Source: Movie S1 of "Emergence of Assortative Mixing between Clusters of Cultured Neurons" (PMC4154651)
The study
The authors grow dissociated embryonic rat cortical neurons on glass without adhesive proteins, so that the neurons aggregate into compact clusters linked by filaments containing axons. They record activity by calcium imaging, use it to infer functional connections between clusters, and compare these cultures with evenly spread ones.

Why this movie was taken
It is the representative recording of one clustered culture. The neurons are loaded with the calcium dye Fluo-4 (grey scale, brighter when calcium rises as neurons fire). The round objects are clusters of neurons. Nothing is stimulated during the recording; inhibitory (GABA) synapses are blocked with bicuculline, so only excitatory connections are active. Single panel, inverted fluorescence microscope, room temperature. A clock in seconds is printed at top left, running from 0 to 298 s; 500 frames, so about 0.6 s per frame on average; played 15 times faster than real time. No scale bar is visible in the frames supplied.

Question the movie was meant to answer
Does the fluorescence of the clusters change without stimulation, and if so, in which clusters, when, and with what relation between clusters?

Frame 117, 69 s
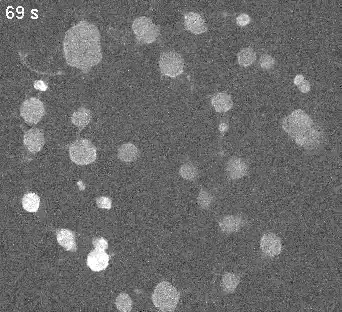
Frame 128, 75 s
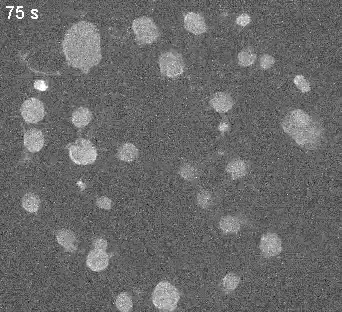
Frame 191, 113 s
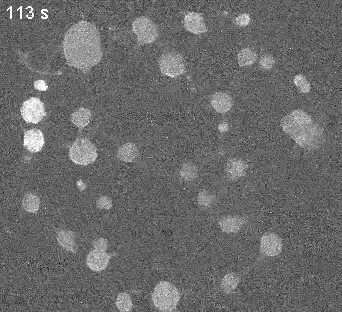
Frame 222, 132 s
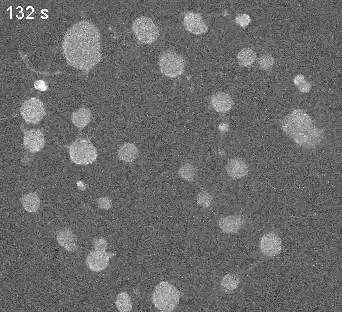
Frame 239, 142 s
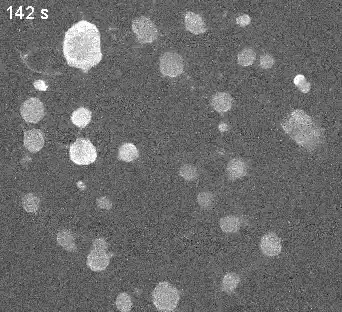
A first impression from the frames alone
Excitation crosses between the left groups in some bursts but not others, and rest time does not predict which. Seen: the upper-left followers fired with the lower-left group near 69, 249 and 287 s, after about 23, 107 and 38 s of rest. They stayed dark at 102, 147 and 175 s, after about 32, 5 and 33 s of rest (frame 172 shows the lower-left group very bright and the stacked two at baseline). Only the 147 s failure looks refractory. Known: in patterned cortical clusters, blocking inhibition made transmission highly consistent (PMC4841573, cited in the notes). Inference: here the link may be a few axons working close to the receiver's ignition threshold, so success depends on the receiver's subthreshold state. If so, a map from one short recording would give graded, probabilistic links. Six events only.

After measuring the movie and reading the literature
Bursts sometimes cross between two cluster groups
In one culture, two neighbouring groups of neuron clusters fired together in 3 of 6 filmed bursts (11 of 25 in the authors' longer plot), never soon after the second group had fired, and what decides the remaining cases is not settled.

The observation holds. In the movie the lower-left group (A) fires six times and the upper-left followers (B) six times; they fire together, within one frame, in 3 of 6 A bursts and separately in the rest. Jumps are tens of times the noise, the background is steady, and neighbouring groups differ in the same frame, so artefacts do not explain it.

The description needs narrowing. A visibly precedes B in only two bursts (69 and 286 s). At 248 s A, B and the big top-left cluster rise in the same frame, so 'A excited B' is not established there. The reader also did not consider the sender's rest or burst size. In the movie both sort the bursts, but six events and clipped peaks prove little.

The authors' Fig. 1C continues the same recording. Matching its dots to the movie and reading them by eye gave 25 A bursts, 11 shared with B against 1.6 expected from shifted records. When B had fired within 13 s none of 5 was shared; later, 11 of 20 were. That agrees with receiver refractoriness, as the reader said for 147 s.

Beyond that the evidence is weak. The shorter of the two rests (raw p = 0.014) and the sender's rest with B recovered (raw p = 0.016) separate outcomes, but after counting all nine comparisons they give p = 0.07 and 0.09; without the movie's own events the sender trend keeps its size (AUC 0.81) but p = 0.15. Some long-rested bursts fail and some short-rested ones succeed; a two-rest model gets 17 of 24. So rest is not a complete predictor, as the reader said, but the data cannot exclude that it is a partial one. Few axons, depression and a subthreshold receiver state are untested; no foothill in B was detected at 102 s.

The best account is a weak excitatory link between two modules, blocked when the receiver is refractory, with the remainder unresolved between chance, sender state and route. This is one pair in one culture.

The source plots the variable grouping and calls it conditional activity; the text and figures I opened do not analyse what decides it. Strength-dependent crossing between clusters is known (PMC4841573), and rest-dependent responses without inhibition are known in cultured networks (PMC3240185). It is a new case of a known kind. The full-rate recording would give leader and burst size for all 25 bursts.

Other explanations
1. Chance near the receiver's threshold once it is recovered (the reader's idea). For: no rest predictor survives correction; 9 of 20 rested bursts fail. Against: sender-rest trend, seldom reached in the refractory-only simulation (1%). No direct evidence for a subthreshold state. About 40% as the whole remainder.
2. Sender burst-size threshold. For: A area larger in 3/3 joint than 3/3 failed movie bursts; PMC4841573 shows the rule. Against: n = 6, clipping, 3 of 5 regions at best, and joint firing could itself prolong A. Not measurable in the raster. About 35% as a contributor.
3. Different routes or a third source. For: the bottom cluster leads at 102 s (frame 171); the big cluster joins at 248 s and all rise together. Against: joint firing is not commoner with the bottom cluster (7/15 versus 4/10) or the big cluster (3/9 versus 8/16, p = 0.68). Burst leader and anything outside the field are untested. About 25% as a contributor.
4. Independent groups. Against: 11 joint versus 1.6 expected. Below 2%.
5. Imaging artefact. Against: stable background, no repeated frames, groups differ within the same frame. Below 2%.

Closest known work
Nearest: PMC4841573 (opened): patterned rat cortical clusters; stronger sender bursts cross with higher probability, 48% of pairs with a clear threshold. Same: conditional crossing. Differs: there bicuculline gave network-wide, consistent transmission; here partial crossing persists in bicuculline, which the source already reports as subset bursts.
PMC4154651 (source, opened): same culture; plots joint and separate bursts without testing what decides them.
PMC3240185 (opened): cultured cortical networks; evoked response length grows with preceding inactivity, also with inhibition blocked. Same: rest dependence without inhibition. Differs: response size, not crossing between groups.
PMC6554329 (keyword passages only): burst threshold set by excitability and refractoriness.
PMC4175468 (search abstract only): two-compartment cultures.
Left as new: only the count for this pair (11/25) and an unproven sender-rest trend.

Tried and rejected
Measurements against the rest reading: sender rest over all bursts AUC 0.69, p = 0.12; receiver rest 0.74, raw p = 0.046, corrected 0.21; receiver rest once recovered 0.60, p = 0.49; shorter rest once recovered 0.66-0.67, p = 0.21-0.23; sender rest without big-cluster bursts 0.89, raw p = 0.02-0.03 (n = 7/5), corrected 0.13; sender rest with movie events removed p = 0.15. B-side view: rest of A or B does not predict whether a B burst includes A (AUC 0.60 and 0.45, p = 0.41 and 0.66).
Dropped: sender rest as a complete rule; 'sender more than receiver'; third-cluster participation as predictor (p = 0.68).
Not recoverable: order at 248 s with 0.6 s frames. No continuous filament is visible between A and B in the mean image, though axons may be too faint.
Limits: dots read by eye from a small figure (calibration residual up to 0.64 s); two B events are marked in only two of three rows in the crop used (one is a joint burst counted as success); B stops firing after about 1336 s, so the last failures may reflect a silent receiver. Dropping the last burst leaves sender AUC 0.84.

